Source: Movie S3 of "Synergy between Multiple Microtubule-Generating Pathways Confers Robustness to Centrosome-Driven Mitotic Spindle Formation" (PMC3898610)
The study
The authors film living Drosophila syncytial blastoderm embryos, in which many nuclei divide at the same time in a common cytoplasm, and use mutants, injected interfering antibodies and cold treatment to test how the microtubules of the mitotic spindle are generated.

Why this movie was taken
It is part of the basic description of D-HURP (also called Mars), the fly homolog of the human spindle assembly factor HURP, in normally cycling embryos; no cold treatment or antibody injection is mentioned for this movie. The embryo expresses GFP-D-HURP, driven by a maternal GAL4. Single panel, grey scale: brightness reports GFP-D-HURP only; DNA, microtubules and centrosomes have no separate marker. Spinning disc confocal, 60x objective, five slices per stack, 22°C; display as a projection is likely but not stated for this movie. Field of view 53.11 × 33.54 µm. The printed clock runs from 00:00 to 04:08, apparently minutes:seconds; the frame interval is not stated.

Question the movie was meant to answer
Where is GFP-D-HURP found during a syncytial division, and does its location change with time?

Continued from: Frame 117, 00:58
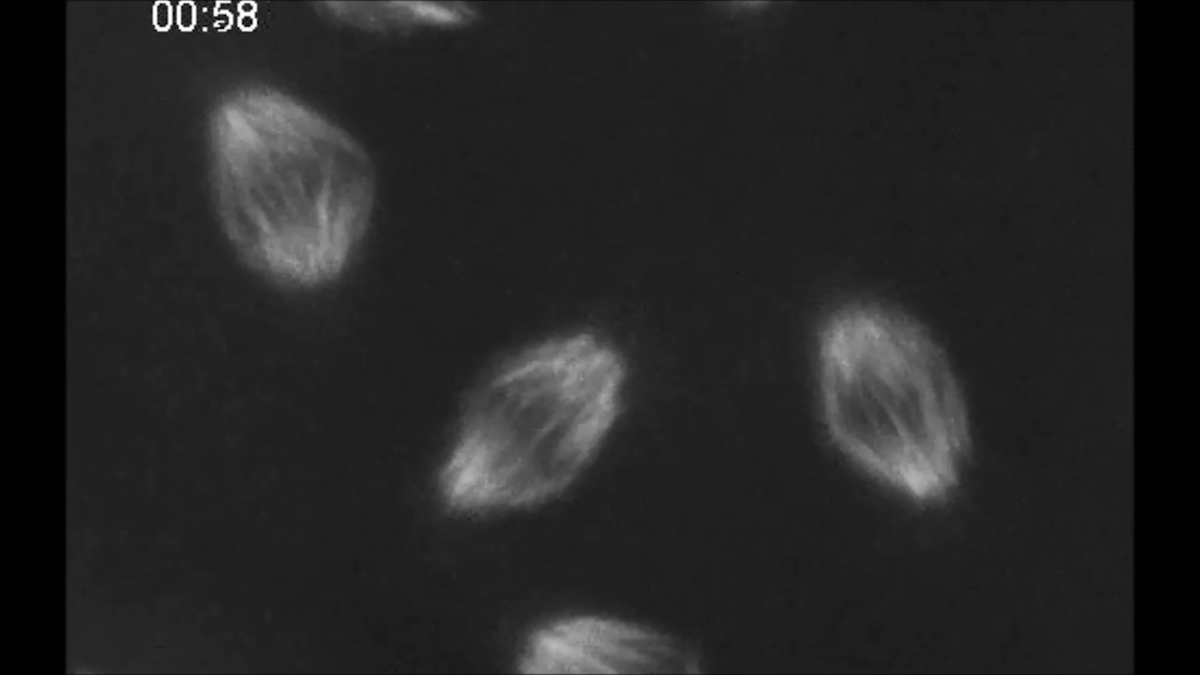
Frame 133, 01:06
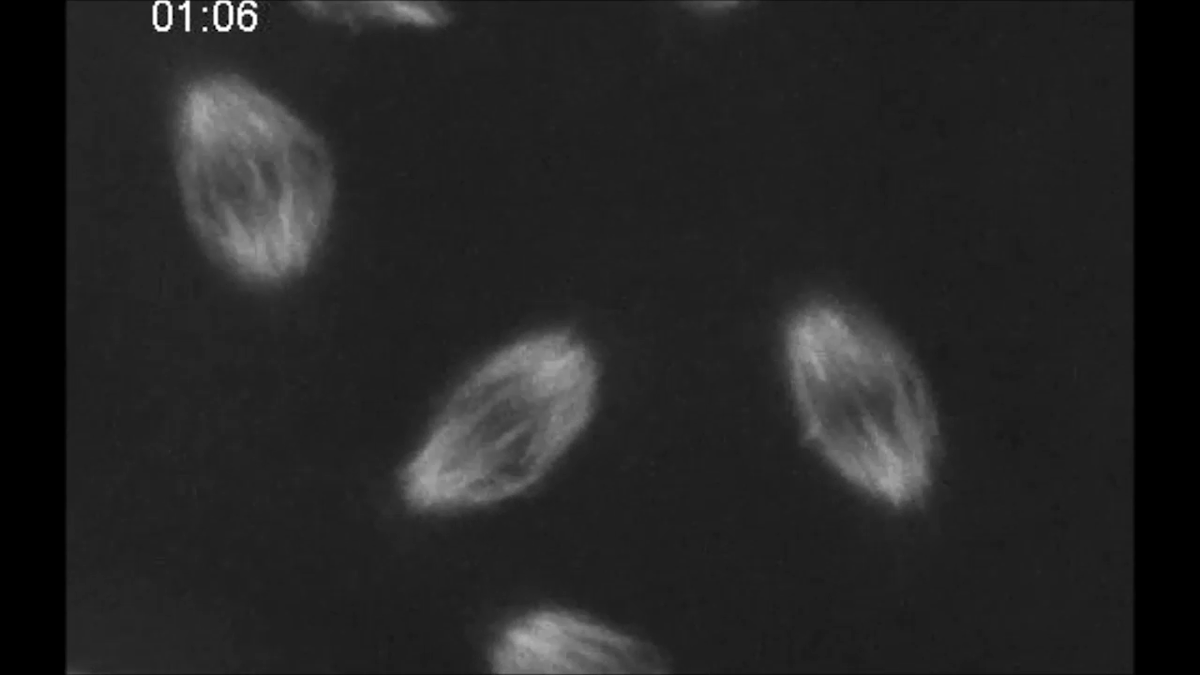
The spindles are becoming slightly longer and more tapered while their internal bundles keep turning over, with D-HURP still on fibres throughout. Each of the three whole spindles gains roughly 0.3–0.6 µm from pole to pole, clearest in the central one. The change is small and tilt or focus could contribute, but it recurs in all three, so outward sliding by motors such as kinesin-5 is a plausible guess.

In the central spindle, a strand from the lower pole strengthens across the eye-shaped gap over the last few seconds, and finer strands join it, partly subdividing the gap. The left spindle's sharp bundle blurs among neighbours within about two seconds, before a different set resolves, so it is not a lasting structure and its identity as a stable kinetochore fibre is less secure.

A short spur appears on the rightmost spindle's flank, perhaps a splayed microtubule bundle. Dim central gaps remain irregular, which fits prometaphase or metaphase, and no labelled asters appear in the cytoplasm.

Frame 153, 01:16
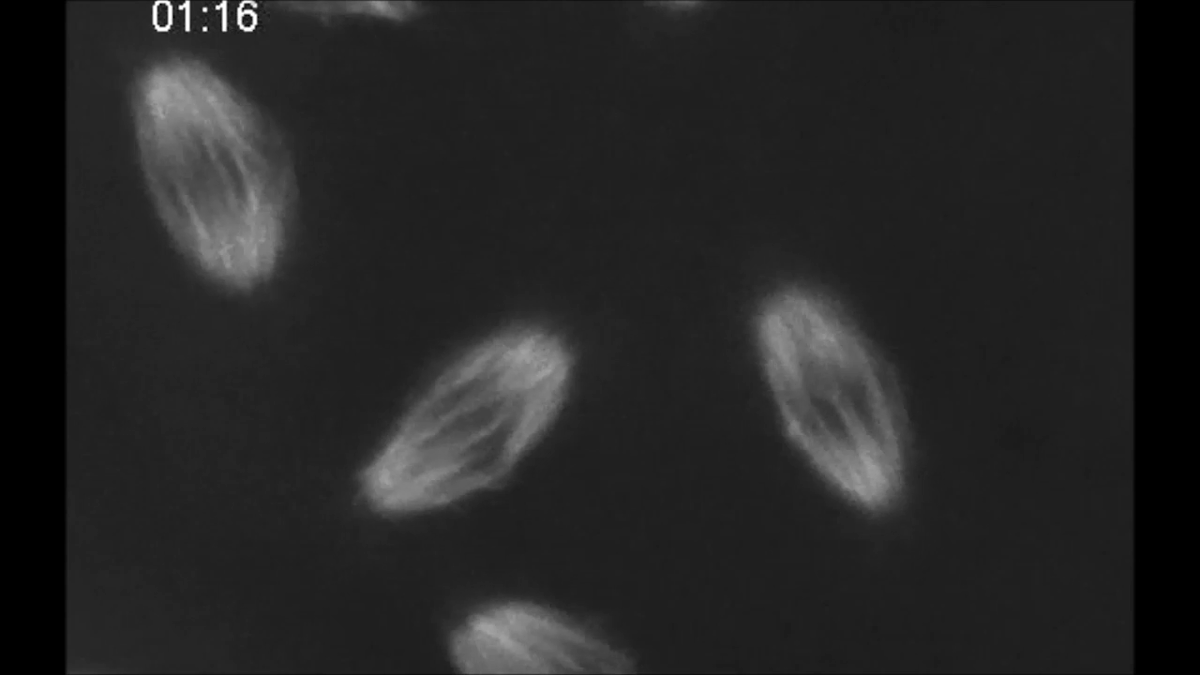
The spindles keep lengthening as they slim, while D-HURP stays on fibres from pole to pole. The left spindle, the shortest and roundest, changes most, gaining roughly 1 µm; the other two gain about 0.8–0.9 µm. Because the spindles point in different directions yet all lengthen, directional drift is an unlikely cause, which strengthens the case for real elongation noted at 01:06. Kinesin-5 sliding fibres apart, with crosslinkers drawing bundles together, remains a plausible guess.

Inside the central spindle, several roughly parallel strands now divide the former eye-shaped gap into narrow slits. In the left spindle, long bundles also cross the dim middle, where at 01:06 the strands were shorter and less aligned. Fibres are therefore becoming more aligned with the pole-to-pole axis, either while chromosomes congress or within an established metaphase spindle; chromosomes are not marked.

The rightmost spindle's spur shrinks to a small bump on its flank, perhaps a splayed bundle being drawn back in. The midzone is not split, so the spindles are before anaphase, in late prometaphase or metaphase.

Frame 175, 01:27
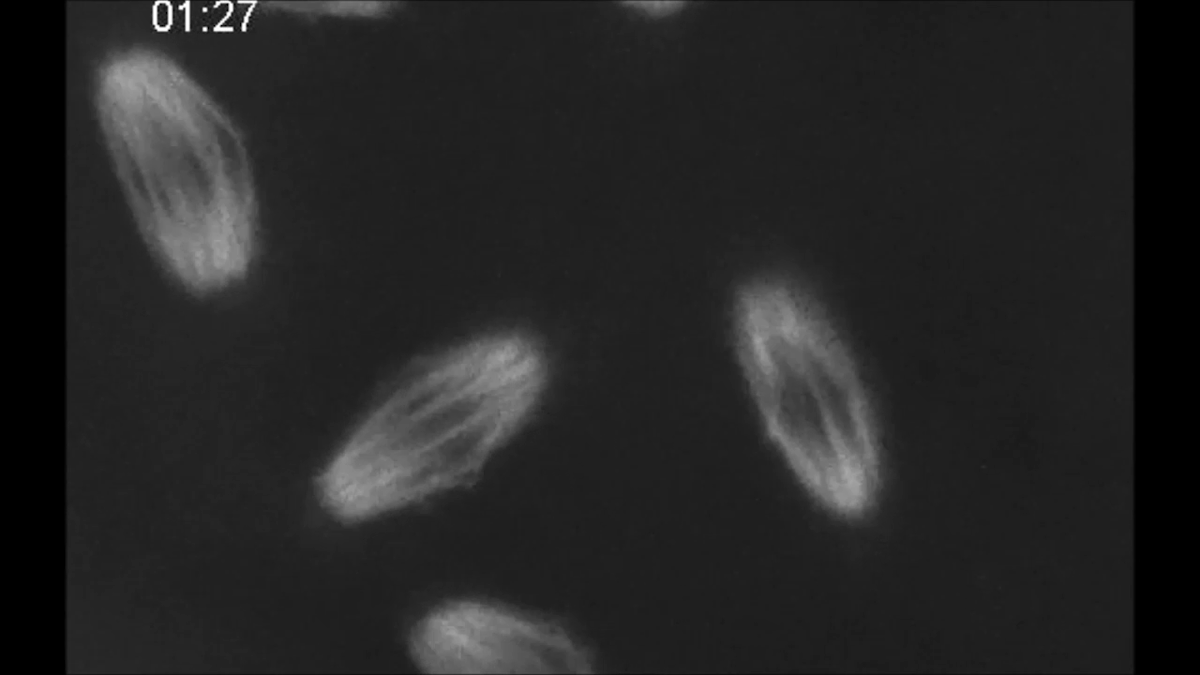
The spindles are still lengthening, by roughly 0.6–1 µm from pole to pole, while D-HURP stays on fibres along their whole length. This continues the trend from 01:16 at a similar or slightly slower pace, and the chromosome region has not visibly split, so it is spindle elongation before anaphase. Motor-driven sliding with growth at the microtubule plus ends remains a plausible guess.

Inside, fibres keep rearranging. In the rightmost spindle, a longer dim opening develops between strong flanking bundles, crossed by a strand or two. In the left spindle, a bundle along one flank bows away from the interior and leaves a narrow slit beside it. The central spindle keeps its nearly parallel strands, though which ones stand out changes every few seconds, and a small spur forms on its flank. The dim spaces probably hold chromosomes. They form no clean equatorial band, but metaphase is at least as likely as late prometaphase, because control spindles with aligned chromosomes show no such band in tubulin.

All the spindles travel the same way by roughly 1–2 µm, again suggesting flow or drift of the shared cytoplasm.

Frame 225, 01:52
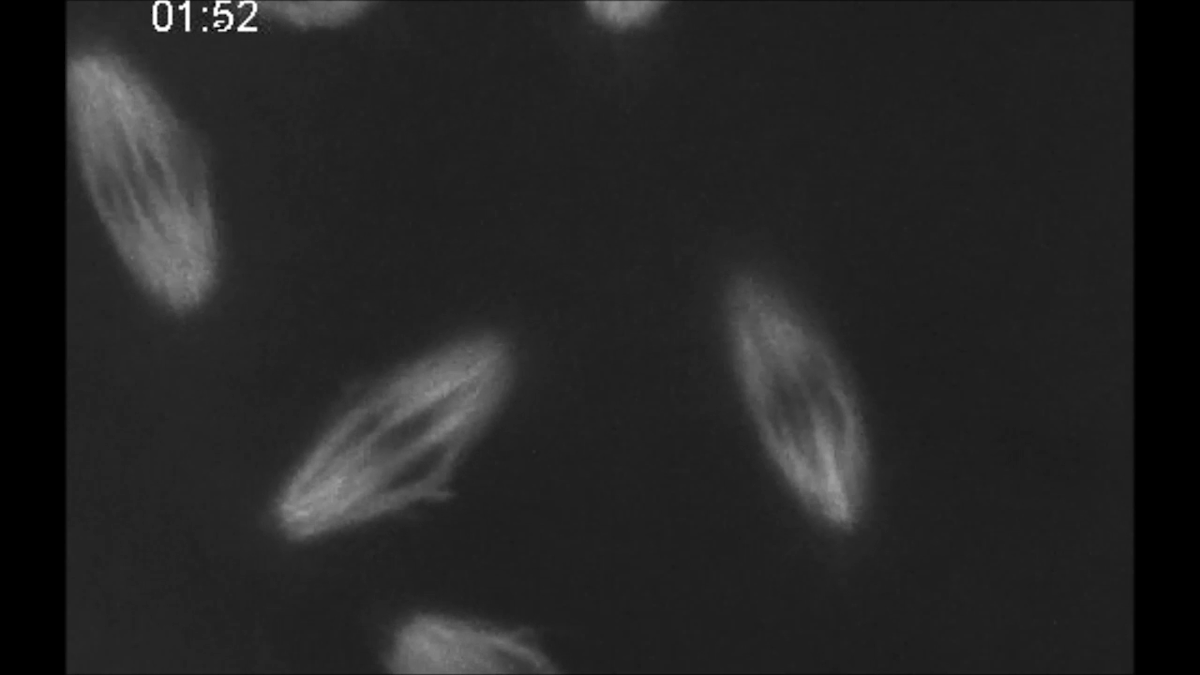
The spindles are still lengthening and tapering towards their poles, but more slowly: the central one gains roughly 0.9 µm in 25 seconds and the rightmost about 0.4 µm, half the pace at 01:27 or less. The left spindle's outer pole has reached the edge of the field, so its length can no longer be followed. They may be nearing a balance between outward sliding and inward forces, although the rightmost spindle's softening upper pole suggests tilt or defocus affects its length. In cycle-12 embryos, other work found a steady length near 10 µm before anaphase B (PMC3080273); the central spindle is already about 14 µm and has held no plateau. D-HURP remains on fibres throughout.

The central spindle's small flank spur grows into a distinct bundle from its lower pole, which meets fibres from the opposite pole at a protruding tip and leaves a dark wedge beside the main body. These could be opposing fibres crosslinked where they overlap, or fibres attached to an unmarked chromosome. In the left spindle, the bowed flank bundle instead fades while interior strands align. No split appears, so metaphase or late prometaphase still fits.

The rightmost spindle moves only about a third as far as the central one, favouring local cytoplasmic flow over whole-embryo drift.

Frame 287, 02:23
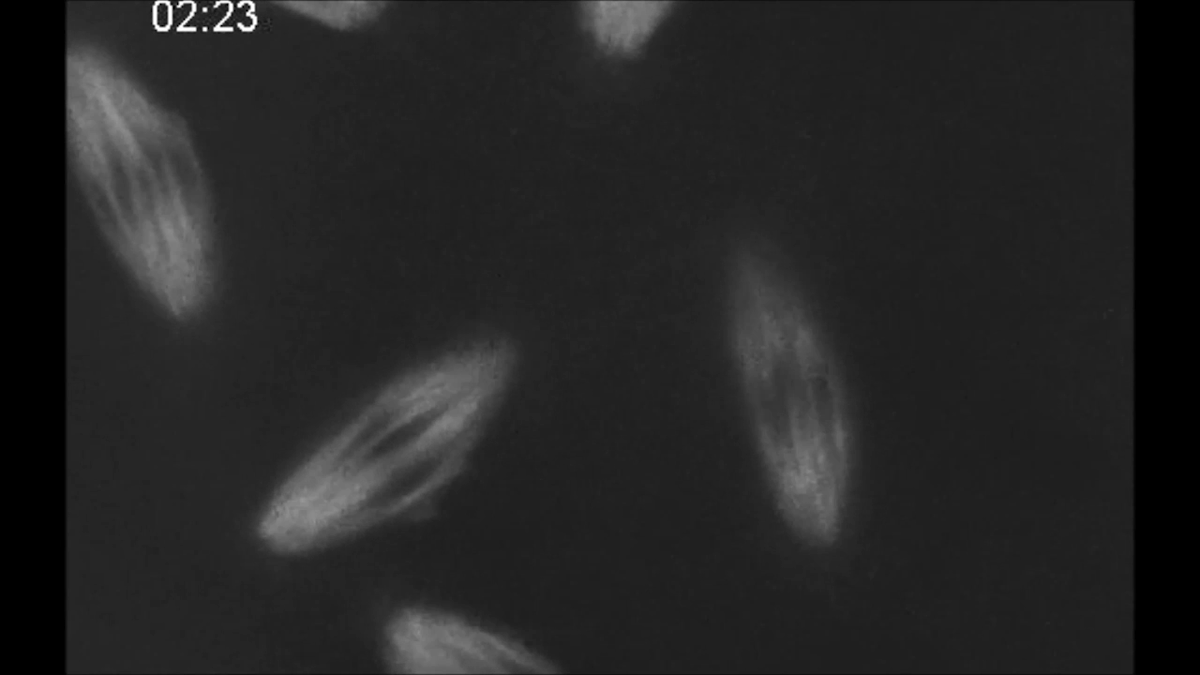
The central spindle is partly drawing its stray flank bundle back towards its fibre array. The protruding tip persists for about 20–25 seconds, shortening over the last ten or so while a second, smaller stub appears beside it. By 02:23 the bundle curves alongside fibres from the opposite pole, but a dark slit still separates it from the main body, so it has not merged. Capture by crosslinkers or motors is a plausible cause, and overlapping opposed fibres seem likelier than attachment to a misplaced chromosome, though neither partner is marked. Meanwhile, the left spindle bows a bundle outward from its flank, so fibre cohesion is still being adjusted.

The central spindle also lengthens by roughly 1 µm, much of it through outward movement of its lower pole, so elongation has not yet reached the balance I suggested at 01:52. The rightmost spindle looks longer and slimmer too, but it also rotates and its upper half dims and blurs, so tilt or defocus makes its gain and apparent D-HURP loss uncertain.

D-HURP stays along the fibres, with no midzone split, so metaphase is likely but anaphase is not evident.

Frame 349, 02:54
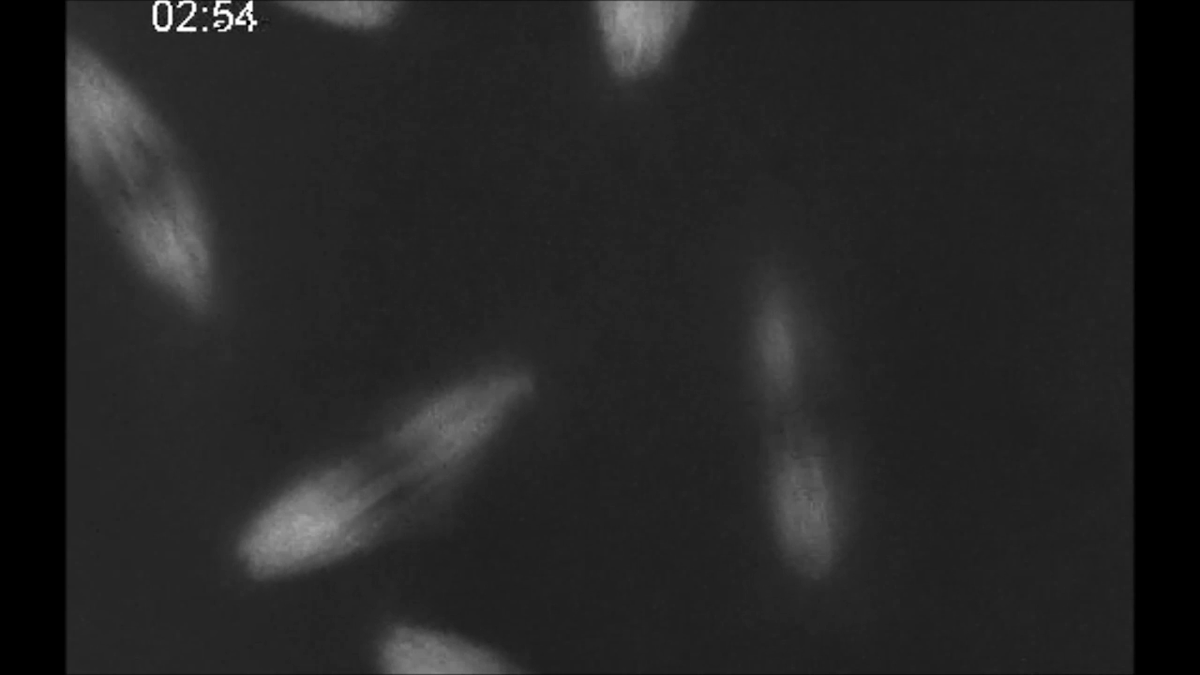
The spindles are entering anaphase: D-HURP withdraws from their middles and concentrates on two half-spindles next to the poles. They do so nearly together: the central midzone fades gradually from about 02:35, and those of the rightmost and left spindles drop from about 02:47–02:52. In the central spindle, the long slits and strands give way to a bright lower half, a dimmer upper half and only thin strands bridging them. Its flank bundle stays out as a pointed strand beside an open wedge until about 02:43, then fades as the midzone clears. Its poles also move about 1.5 µm further apart.

Kinetochore fibres shortening as sister chromatids move poleward may carry D-HURP with them, leaving interpolar fibres poorly labelled, or D-HURP may detach from midzone fibres; chromosomes and tubulin are unmarked. Loss of the fibres themselves is less likely, because in this study's tubulin-labelled control embryos microtubules still fill the midzone after chromatids separate. In other work, full-length Mars was also kept off the anaphase central spindle by its C-terminal region, apparently under control of phosphorylation (PMC3617137). Defocus may dim the rightmost's upper half, but cannot explain matching gaps in all three spindles.

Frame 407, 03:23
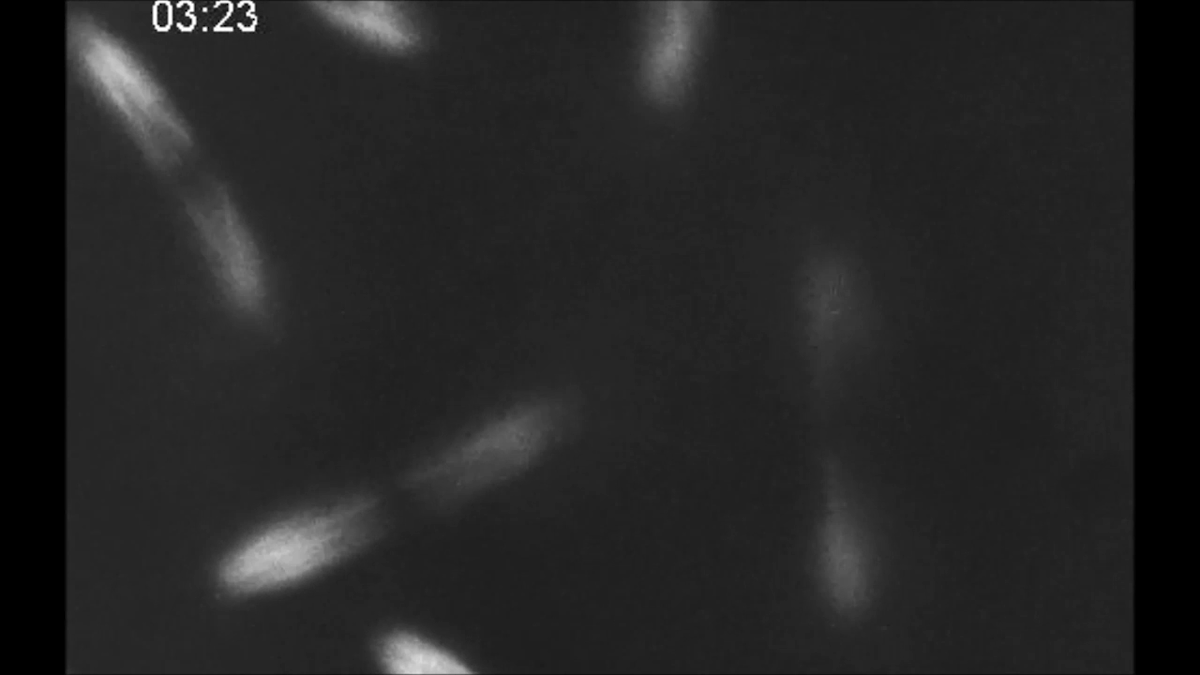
The spindles are elongating through anaphase, probably anaphase B, with D-HURP on two separating half-spindles. The central spindle's poles move about 2–2.5 µm further apart in 29 seconds, roughly 0.08 µm/s, which matches the published anaphase B rate in these embryos (0.08 µm/s, PMC3080273); the blurred rightmost gains perhaps 3 µm. The thin strands bridging the central midzone fade by about 03:08, leaving blunt halves. These then slim and taper towards each other, so a narrow D-HURP-poor gap remains although the poles separate.

The labelled halves are not shortening; in the central spindle both stay about 7–8 µm long. This weakens my 02:54 suggestion of shortening kinetochore fibres carrying D-HURP. More likely, it also coats non-kinetochore fibres but avoids the midzone, where antiparallel microtubules overlap and are thought to slide under kinesin-5 in these embryos. Exclusion through phosphorylation is plausible: alanine mutations at some sites in Mars's C-terminal region were reported, as unpublished data, to increase its central-spindle localisation (PMC3617137). Nothing here tests it.

One half of each spindle is dimmer, probably from tilt or defocus rather than unequal D-HURP loading. No rounded, refilled nuclei are visible yet.

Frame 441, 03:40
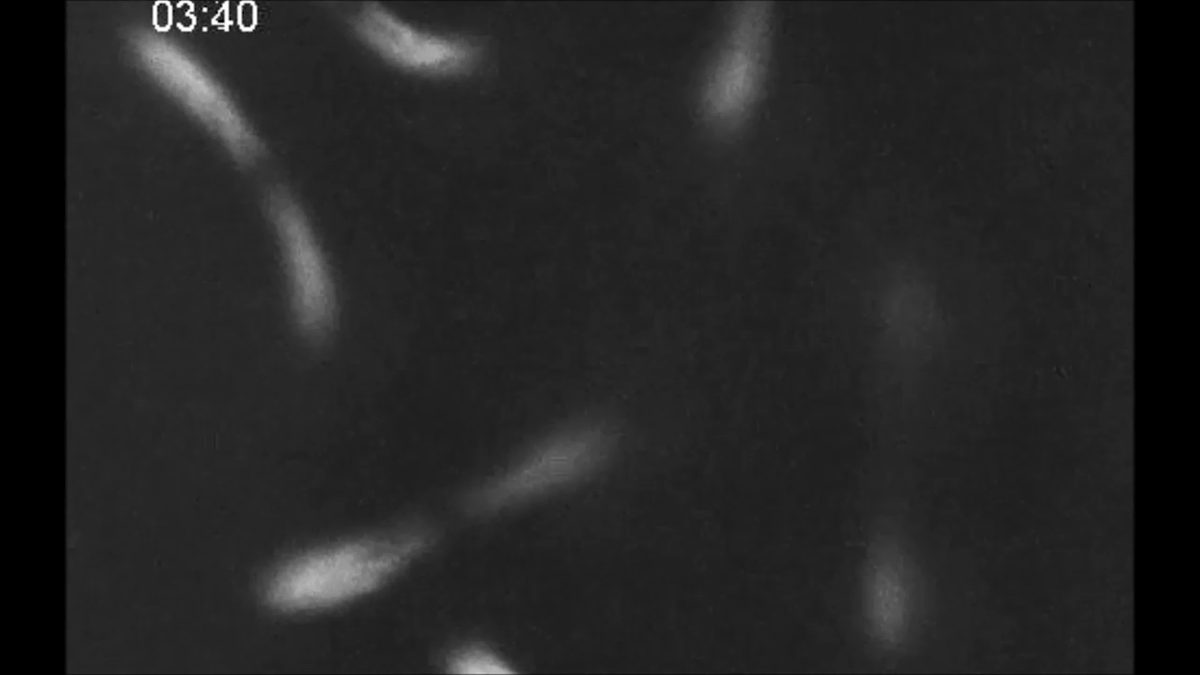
The spindles are passing from rapid anaphase B into late anaphase or early telophase. D-HURP still marks two half-spindles, but elongation has nearly stalled. The central spindle stays close to 20 µm over 17 seconds, and the left gains only about 0.5 µm. The rightmost may still be lengthening, but its ends are too blurred to measure well.

The left spindle instead bends: the angle between its halves roughly doubles, making a smooth arc, and the half visible in the upper neighbour curves too. Slender microtubule bundles probably buckle if sliding continues while the poles are held back, although the local flow carrying the spindles about 2–3 µm could also bend them.

The halves slim and the central pair taper into narrow necks, probably as midzone fibres are bundled, yet a D-HURP-poor gap persists. In the rightmost spindle, the lower half's inward tail fades and its labelled part shortens, suggesting release of D-HURP or fibre loss, or simply tilt. No refilled nuclei are visible.

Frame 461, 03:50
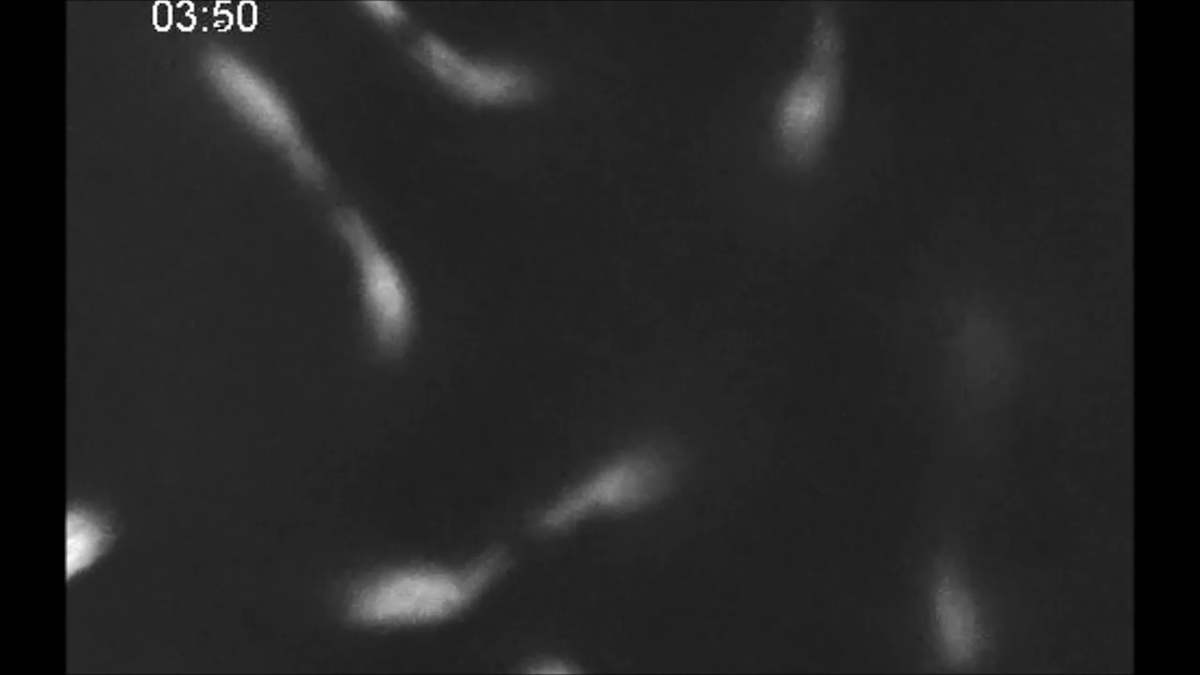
The late anaphase/early telophase spindles are compacting each D-HURP half into a broader outer body with a thin stalk facing the midzone. The shape sharpens gradually in the left spindle's lower half, both halves of the central spindle and the upper-right neighbour. The bodies hardly widen while the stalks narrow, so interpolar fibres are probably being lost or bundled. D-HURP may be gathering around re-forming daughter nuclei, but no round, evenly filled nucleus is visible and chromatin is unmarked, so re-import remains a guess.

Elongation has stopped: the left spindle holds its length and the central one's end-to-end distance falls by about 1 µm, partly because its brighter half kinks where body meets stalk. The left spindle's bend partly relaxes, weakening buckling under continued sliding as its cause. The flow now carries all the spindles roughly 4 µm, and may bend them.

The D-HURP-poor midzone gap persists and now also appears in the upper neighbour.

